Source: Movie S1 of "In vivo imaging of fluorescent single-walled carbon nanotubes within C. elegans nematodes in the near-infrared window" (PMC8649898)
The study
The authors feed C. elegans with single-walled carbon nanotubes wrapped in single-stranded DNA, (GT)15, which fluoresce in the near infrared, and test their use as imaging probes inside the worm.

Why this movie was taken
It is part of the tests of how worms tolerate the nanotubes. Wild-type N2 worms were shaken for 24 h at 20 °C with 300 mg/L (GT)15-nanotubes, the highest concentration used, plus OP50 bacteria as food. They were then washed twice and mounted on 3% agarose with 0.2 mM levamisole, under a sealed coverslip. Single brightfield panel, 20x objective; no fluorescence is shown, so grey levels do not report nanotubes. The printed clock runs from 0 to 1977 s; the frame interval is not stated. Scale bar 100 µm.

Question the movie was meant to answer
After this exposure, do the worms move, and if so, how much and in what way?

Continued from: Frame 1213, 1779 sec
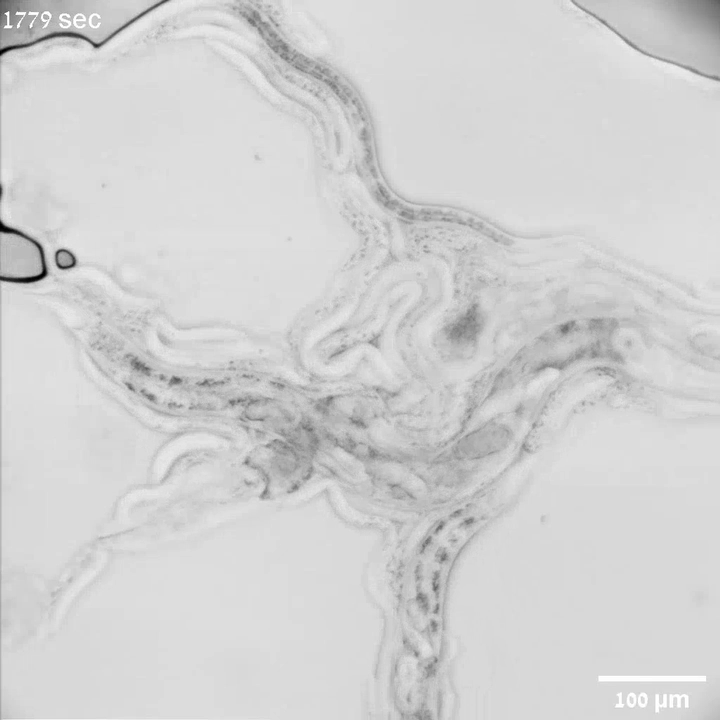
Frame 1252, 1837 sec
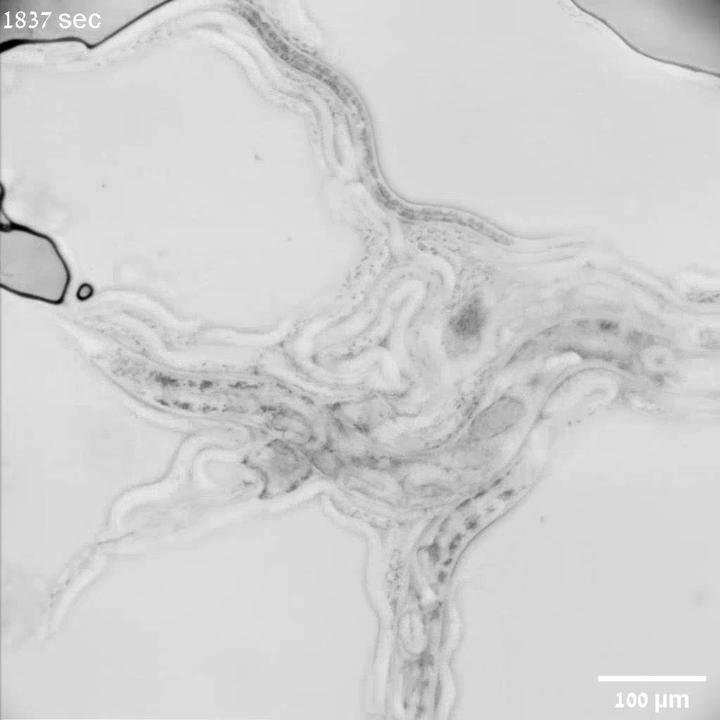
The adult's forward run fades further: the bulb, oval embryo, folded egg and paired posterior granules creep about 25-30 µm headward, mostly between 1797 and 1819 s, then stall. That averages roughly 0.5 µm/s, with no clear reversal yet. A weaker forward drive, levamisole or added resistance could each explain the slowing.

Resistance remains plausible because the second large worm is working at the same corner: its granules slip back about 35 µm by 1810 s, then push in by about 85 µm, tapered tip first, along the adult's flank. It too can therefore switch direction. A pale oval behind its foremost granules travels with it and could be an egg, though its identity is uncertain. The rear air pocket's tip advances in step with the adult, by nearly the same distance up to 1819 s, so displacement by the worm explains it simply.

The arched larva straightens by 1797 s, then refolds into a hook against the crumpled mass, showing that its muscles still relax as well as contract. Another forms a hairpin beneath the adult's front. The dark-gut worm stays still.

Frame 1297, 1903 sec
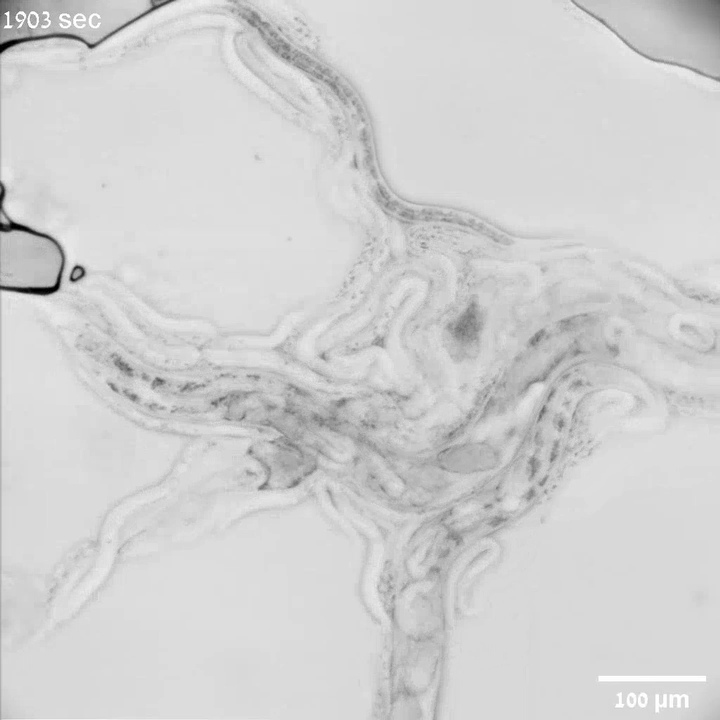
The adult makes one more short forward push, then switches to reverse. The oval embryo gains about 20-25 µm by 1863 s, pauses near 1872 s, then backs up roughly 65 µm at about 2 µm/s. The bulb and paired posterior granules also end up tailward, so the whole body moves. This probably marks renewed AVA-type backward drive; a stalled motor system would not reverse this fast.

The second large worm offers a trigger. Its tapered end surges roughly 120 µm along the adult's anterior flank, mostly by 1881 s, then stops and begins to slip back by 1903 s. In other work, touch to the front half, sensed by ALM and AVM neurons, evokes backing. Contact fits the timing here, though mechanical pushing remains possible. A file of ovals, one with folded contours, follows up the lower channel behind the paired granules, so this worm is probably a gravid adult too, also carrying late embryos and, with no bulb at its leading tip, probably arriving tail-first.

The larval hook beside the crumpled mass opens, while another hairpin forms by the lower channel. The dark-gut worm stays still.

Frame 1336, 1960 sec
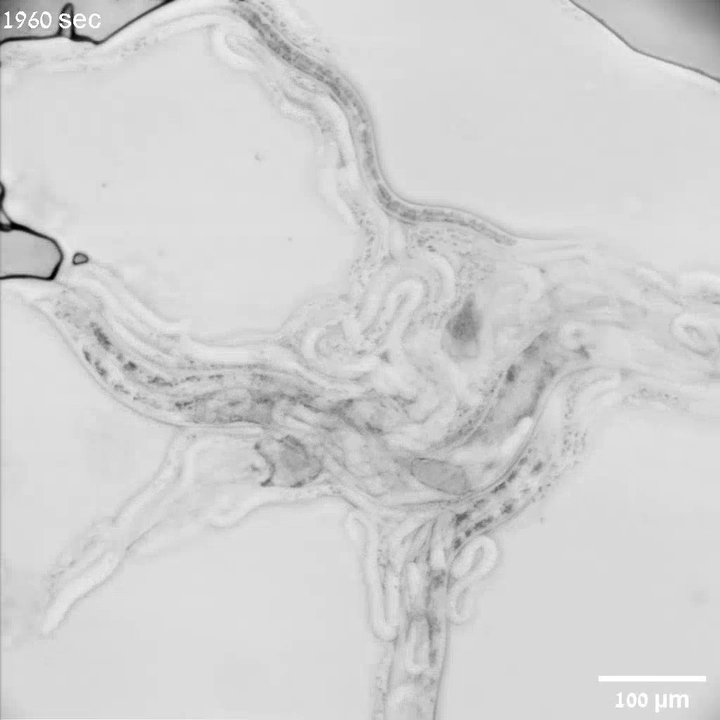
The two large worms now move apart, each on its own timing. The second worm begins first: its paired intestinal granules slide back down the adult's flank by roughly 80 µm through the interval, about 1.4 µm/s, and its egg outlines return down the lower channel. If its tapered end is the tail, it is now crawling forward. In other work, touch to the rear half, sensed by PLM neurons, evokes forward movement, so contact between tail and flank could have driven this switch. Meanwhile the adult pushes forward about 30 µm by 1929 s, then retreats about 60 µm, fast at first and nearly stopped by 1950-1960 s. Its posterior granules make the same moves, so the whole animal travels.

Because the adult advances while its neighbour withdraws, the two are not simply carrying each other. That favours separate motor switching, although friction could add to the adult's later retreat.

Larvae still fold and unfold: the hairpin beside the lower channel curls into a tighter loop, and one across the channel doubles over by 1942 s. The dark-gut worm stays still.

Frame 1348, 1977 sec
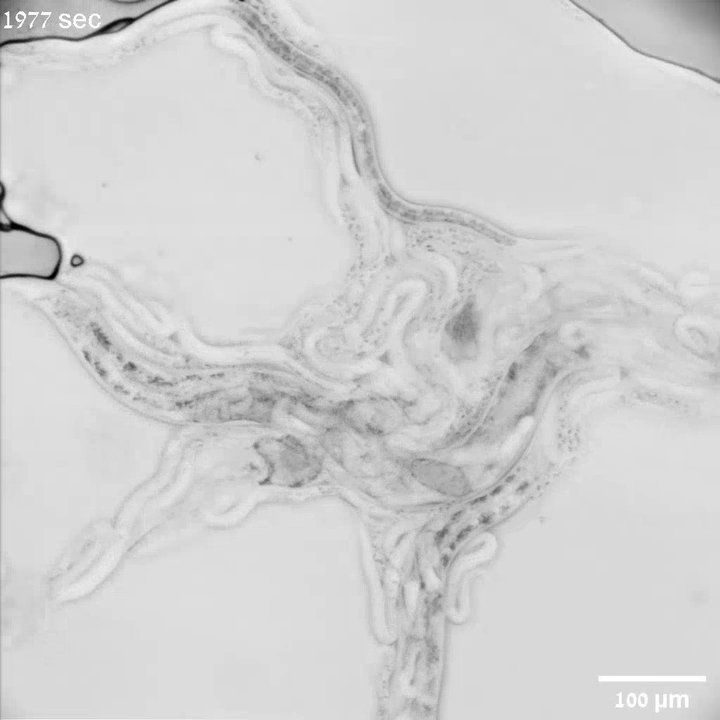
The second large worm keeps withdrawing while the adult stops, so the two are again not simply carrying each other. The second worm's paired intestinal granules and egg outlines slip about 20 µm further down the lower channel, a little over 1 µm/s, probably a forward crawl with its tail trailing, whereas the adult's oval embryo, bulb and posterior granules barely shift. The adult's pause is too brief to call paralysis, since it has restarted from similar stalls. The dark-gut worm stays still.

Larvae are still bending: the tight loop beside the lower channel opens into a hook, its neighbour draws in a curled end, and one in the lower-left strand bends its straight tip inward.

At the end of the recording, larvae still flex vigorously, and two probable gravid adults have travelled slowly and switched direction. Neuromuscular coordination therefore survives both the nanotube exposure and half an hour on levamisole in many animals. Whether the slow adult pace or the dark-gut worm's stillness reflects nanotubes, levamisole or confinement needs the NaCl control.

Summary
Body-wall muscle contracts and relaxes alternately under cholinergic and GABAergic motor neurons, sending bends along a pressurised body. Young larvae refold, curl and straighten from the first minutes to 1977 s. One gravid adult, tracked by its pharyngeal bulb, embryos and intestinal granules, slides back and forth by up to about 80 µm (to 625 s), then crawls forward some 340 µm (to 903 s). It reverses by about 300 µm at up to roughly 4 µm/s (942-1035 s), goes forward again (1065-1240 s), shuttles (to 1657 s), and runs forward, slowing, to 1863 s. It reverses from about 1872 s, as a second probable gravid adult pushes along its flank, which fits touch-evoked backing, then advances and retreats once more. The second animal's leading end tapers and shows no pharyngeal bulb, so it probably backed in tail-first and later left by crawling forward. Probable alternation between forward and backward circuits explains why well over a millimetre of travel leaves the first adult only about 140 µm from its start. One dark-gut worm lies still until about 900 s and then slides out of view as another, or the same one doubling back, undulates in (to 969 s) and then mostly rests.

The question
After the exposure, the worms do move. Larvae bend repeatedly and vigorously throughout, while two adults crawl slowly, mostly at 0.5-4 µm/s, with pauses and many direction changes. Coordinated bending and switching show that nerve and muscle still work. The paper's matching 0.1 M NaCl movie (taken by file order to be S2) also shows slow worms: a small one bends its way along a strand at about 1 µm/s (426-630 s) and a longer, slender one crosses at roughly 6 µm/s (1453-1497 s). Slow crawling is therefore not special to the nanotubes. The two movies hold few worms of different stages and crowding, so they cannot show that exposed worms move normally or that nanotubes have no effect. Nanotube uptake is not shown, and pharyngeal pumping is not resolved.

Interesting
1. Both large worms carry folded, probably late embryos, and none is visibly laid. Liquid and stress are known to inhibit laying and can end in internal hatching [PMC10987095]. I am fairly confident of retention. A pale finger-like body beside the first adult's anterior intestine keeps its place and shape from 0 to 1977 s, so it is more likely the bend of the gonad than a hatched larva, though brightfield cannot prove it. Staging eggs and comparing liquid culture with and without nanotubes would test retention.

2. Larvae stay vigorous through half an hour of levamisole while adults are slow. Drug entry, sensitivity or confinement could differ with stage. Survival of movement is not surprising, since a screen that bathed adults in twice this dose scored resistance only after 40 minutes [PMC8049432]. The contrast is clear, its cause unknown. Staged worms with and without levamisole, including resistant *unc-29* mutants, would separate these.

3. Long stillness here can be reversible. Granules of the second large worm sit almost unchanged in the lower channel until 1415 s, then withdraw, and return from about 1587 s; the first dark-gut worm shifts less than about 10 µm in 900 s and then moves more than 100 µm in about 30 s. Rest or trapping may therefore also explain the dark-gut worm's later stillness. Confidence is moderate; gentle touch, or calcium imaging of muscle, would test it.

